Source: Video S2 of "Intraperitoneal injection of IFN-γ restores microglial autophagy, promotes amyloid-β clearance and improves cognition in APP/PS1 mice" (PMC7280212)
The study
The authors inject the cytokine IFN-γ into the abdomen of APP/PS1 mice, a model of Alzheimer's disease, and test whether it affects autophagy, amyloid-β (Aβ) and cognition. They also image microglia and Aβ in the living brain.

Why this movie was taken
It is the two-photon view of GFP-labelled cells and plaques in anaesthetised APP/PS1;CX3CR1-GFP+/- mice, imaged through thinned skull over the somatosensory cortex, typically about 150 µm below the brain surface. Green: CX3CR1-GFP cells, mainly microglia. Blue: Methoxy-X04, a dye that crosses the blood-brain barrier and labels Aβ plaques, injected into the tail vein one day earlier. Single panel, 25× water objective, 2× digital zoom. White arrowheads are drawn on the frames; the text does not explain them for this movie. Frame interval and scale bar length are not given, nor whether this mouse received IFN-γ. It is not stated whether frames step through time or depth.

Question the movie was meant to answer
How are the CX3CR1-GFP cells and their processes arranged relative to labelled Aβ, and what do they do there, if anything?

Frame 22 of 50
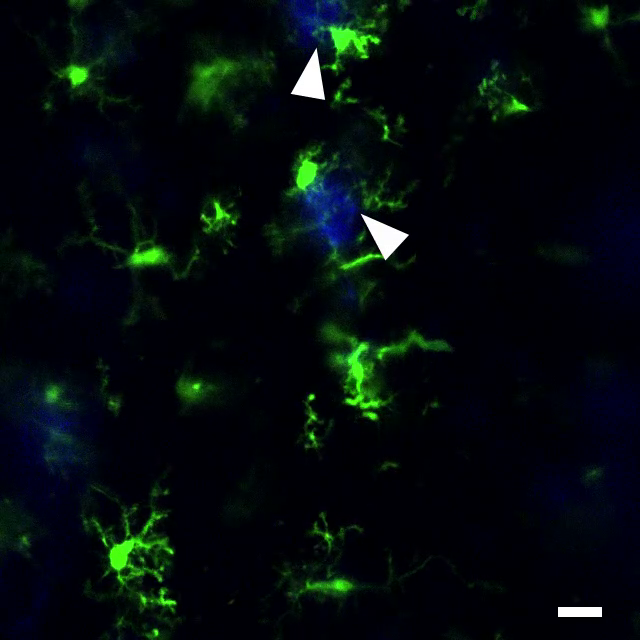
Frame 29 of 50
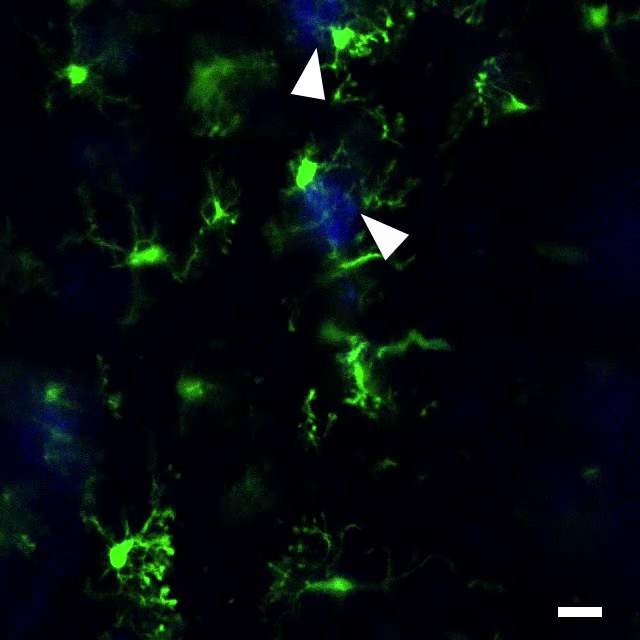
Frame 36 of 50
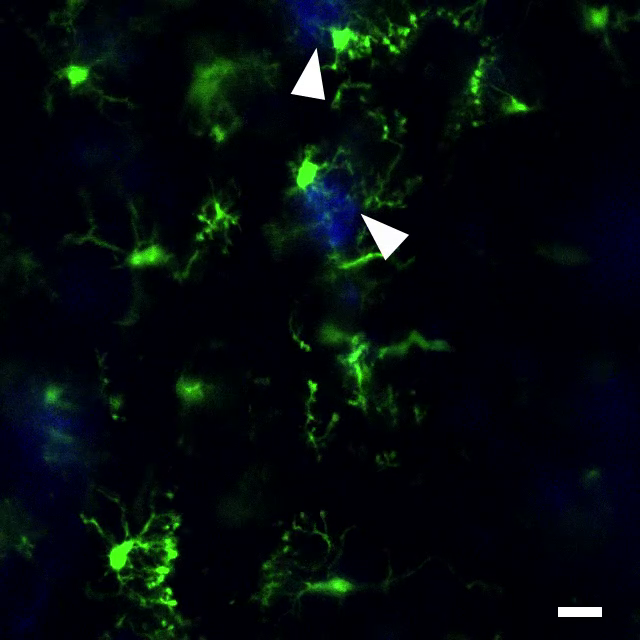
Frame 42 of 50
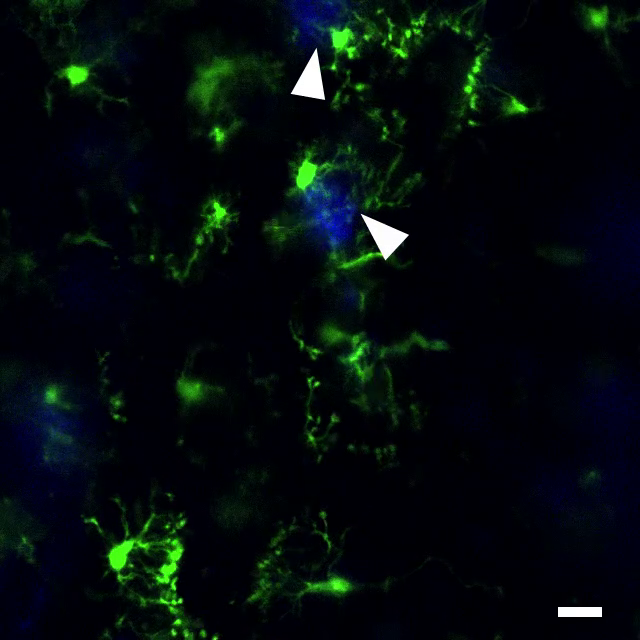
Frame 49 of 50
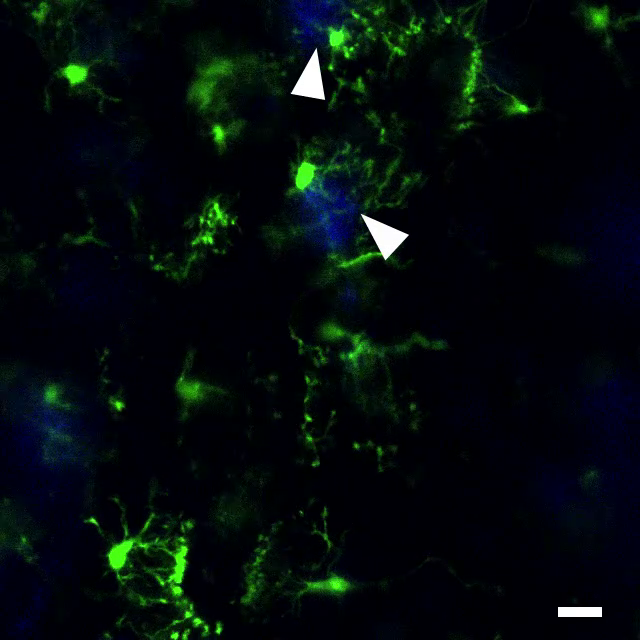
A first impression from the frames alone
Two microglia build opposing walls around an unlabelled space, and the ramified cell's wall also curves along its lower side. Seen: the elongated cell's fringe appears around frames 19-24 and advances toward the ramified cell. From about frame 26 the ramified cell gathers knobbed tips into a bar facing it, while its body stays fixed. By frames 41-50 a diagonal row of beads continues from the foot of the bar below the gap, so the dark space is bounded on more than two opposite sides. Established: microglial processes converge on focal injury and can wall off a core, with bulbous tips under ATP-P2Y12 signalling (PMC7769883, as in my notes). Inference: a hidden focal target is being enclosed, perhaps a dying cell, a leaky capillary or a light-damaged spot. A straight vessel alone explains the curved lower row less well. No Aβ is labelled there, so this may be the strongest directed response in the field and yet unrelated to plaques.

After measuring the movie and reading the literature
Microglia close in on two unmarked spots
In one movie of a living Alzheimer's-model mouse brain, immune cells push beaded arms towards two small dark areas that carry no amyloid label, much as they do around a tiny injury, while no such rush is measured at the two plaques the authors marked.

What is missing comes first. No vessel, death or ATP reporter exists here, the frame interval is unstated, and the only other movie has too little motion to test. So the target and cause are untested, in one movie of one mouse.

The observation itself is real. Two of two named microglia, with stationary bodies, send beaded tips towards each other across a dark space. The elongated cell's fringe advances 0.70 µm per frame and the ramified cell's bar 0.42. A whole-field flow map peaks at this gap. Motion points inward from 8 of 8 sectors in the late half, and the fitted point has a cosine of 0.65 when 500 permutations reached at most 0.35. The lower bead row enters from the image edge and may belong to another cell.

An arbor carried through the focal plane is unlikely: a plaque and a thin process keep their texture (0.93, 0.87) while wall regions change. Two cells do fade and one soma narrows, so local focus change is not excluded.

The gap is not unique. A second unlabelled area at the upper right is approached from 6 of 6 usable sectors. Each fitted centre lies within 5 µm of a dim speck present before the walls, which chance gives 1-3% of the time per site; the fits are less precise than that distance, so the specks as targets are an inference.

Plaques: 0 of 2 arrowed plaques show inward motion. Of 11 blue objects, only 4 have enough motion to judge, and 1 of them, on a fading central cell, shows weak inward flow. I therefore claim nothing about plaques in general.

This is the usual response to focal injury, filmed with laser lesions in APPPS1 mice, as an advancing ring after photodamage, and as isolation of damage within 20 minutes. One distant soma loses most of its signal within three frames, which would fit tissue stress but happens after the walls began. Skull thinning, imaging light, a microbleed or a dying neuron all remain possible.

The source paper describes the movie only as cells surrounding Aβ; the opened figures do not show this motion. What remains new is two such sites without a reported lesion. I rate it an unreported instance of a known behaviour, useful mainly as a caution: the strongest motion in this movie is not at the marked plaques.

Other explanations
1. Z-scan or slow focus drift showing an oblique arbor, 7%. Against: plaque texture correlates 0.93 first to last, a thin bar 0.87, elongated-cell region 0.86; wall regions 0.18-0.24; elongated soma 102->97. For: two cells fade, the defocused blob falls to 0.72, the left plaque to 0.58, the elongated soma's width at half maximum shrinks from 33 to 18 px, and Methods mention a stack. A uniform sweep is unlikely; local tissue tilt is not excluded.
2. Alignment along a vessel, 15%. For: fairly straight wall faces and dark gaps. Against: inward flow from 8 of 8 and 6 of 6 sectors. A leaky vessel in cross-section remains possible.
3. Endogenous focus (dying neuron, microbleed, Aβ that Methoxy-X04 misses), 30%. Not separable from light or surgical damage here.
4. Shadow or display clipping makes the gap dark, <5%: blue in the gap is about 7, as at x 360-440 (6-8); a static shadow does not move fronts.
5. Drift or compression, <3%: shift <=0.5 px; one local intensity drop at frame 37.
6. Ordinary surveillance, <5%: permutation maxima 0.35-0.41 against 0.65-0.74.
Percentages for causes (3 against damage) overlap with 1 and 2 and are judgements.

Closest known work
NEAREST: PMC3620049 (opened): APPPS1;Cx3cr1-GFP mice, in vivo two-photon, Methoxy-X04; processes extend to a laser lesion, less than in controls. Same cells and behaviour in a related amyloid mouse; the lesion there was deliberate.
PMC6513965 (opened): processes form a ring approaching deliberate photodamage, 1.2-1.6 µm/min by one method and 1.6-2.6 across conditions; no amyloid.
PMC4647842 (opened): processes isolate and cover laser-damaged areas within 20 min.
PMC4424843 (opened): processes redirect to a laser injury with an autofluorescent sphere.
PMC7769883 (opened): convergence and inward-velocity metrics; bulbous tips by ATP-P2Y12. It supports the reader's mechanism citation in general; the passages I read do not describe walling off of a core.
PMC6019563 (search hit only): microglial migration after laser microhaemorrhage.
LEFT AS NEW: two such sites in one field with no lesion reported, while the two arrowed plaques show none. I found no paper reporting that, in 8 searches.

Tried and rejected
Uniform z sweep: rejected on texture correlation, with the contrary numbers listed under rivals. Shadow band in blue: none. Autofluorescence by colour ratio: inconclusive. Centres (195,250) and (340,430): cosine -0.25 and 0.28. All 11 blue objects tested: the two arrowed plaques score -0.51 and -0.36; only 4 of 11 have over 800 moving pixels late, and 1 of those 4, at (358,355), scores 0.62; the left plaque (47,439) scores 0.64 on just 246 pixels with 0.01 px/frame. The blue at (358,355) lies on a bright GFP cell, so bleed-through is possible. The upper arrowed plaque adjoins the second site, so its outward score partly reflects that site. S1 has no usable centres; a check's S1 flow maxima came from a metric without a motion threshold, near a bright flash in clip 1, and are not used. A check returned no output.

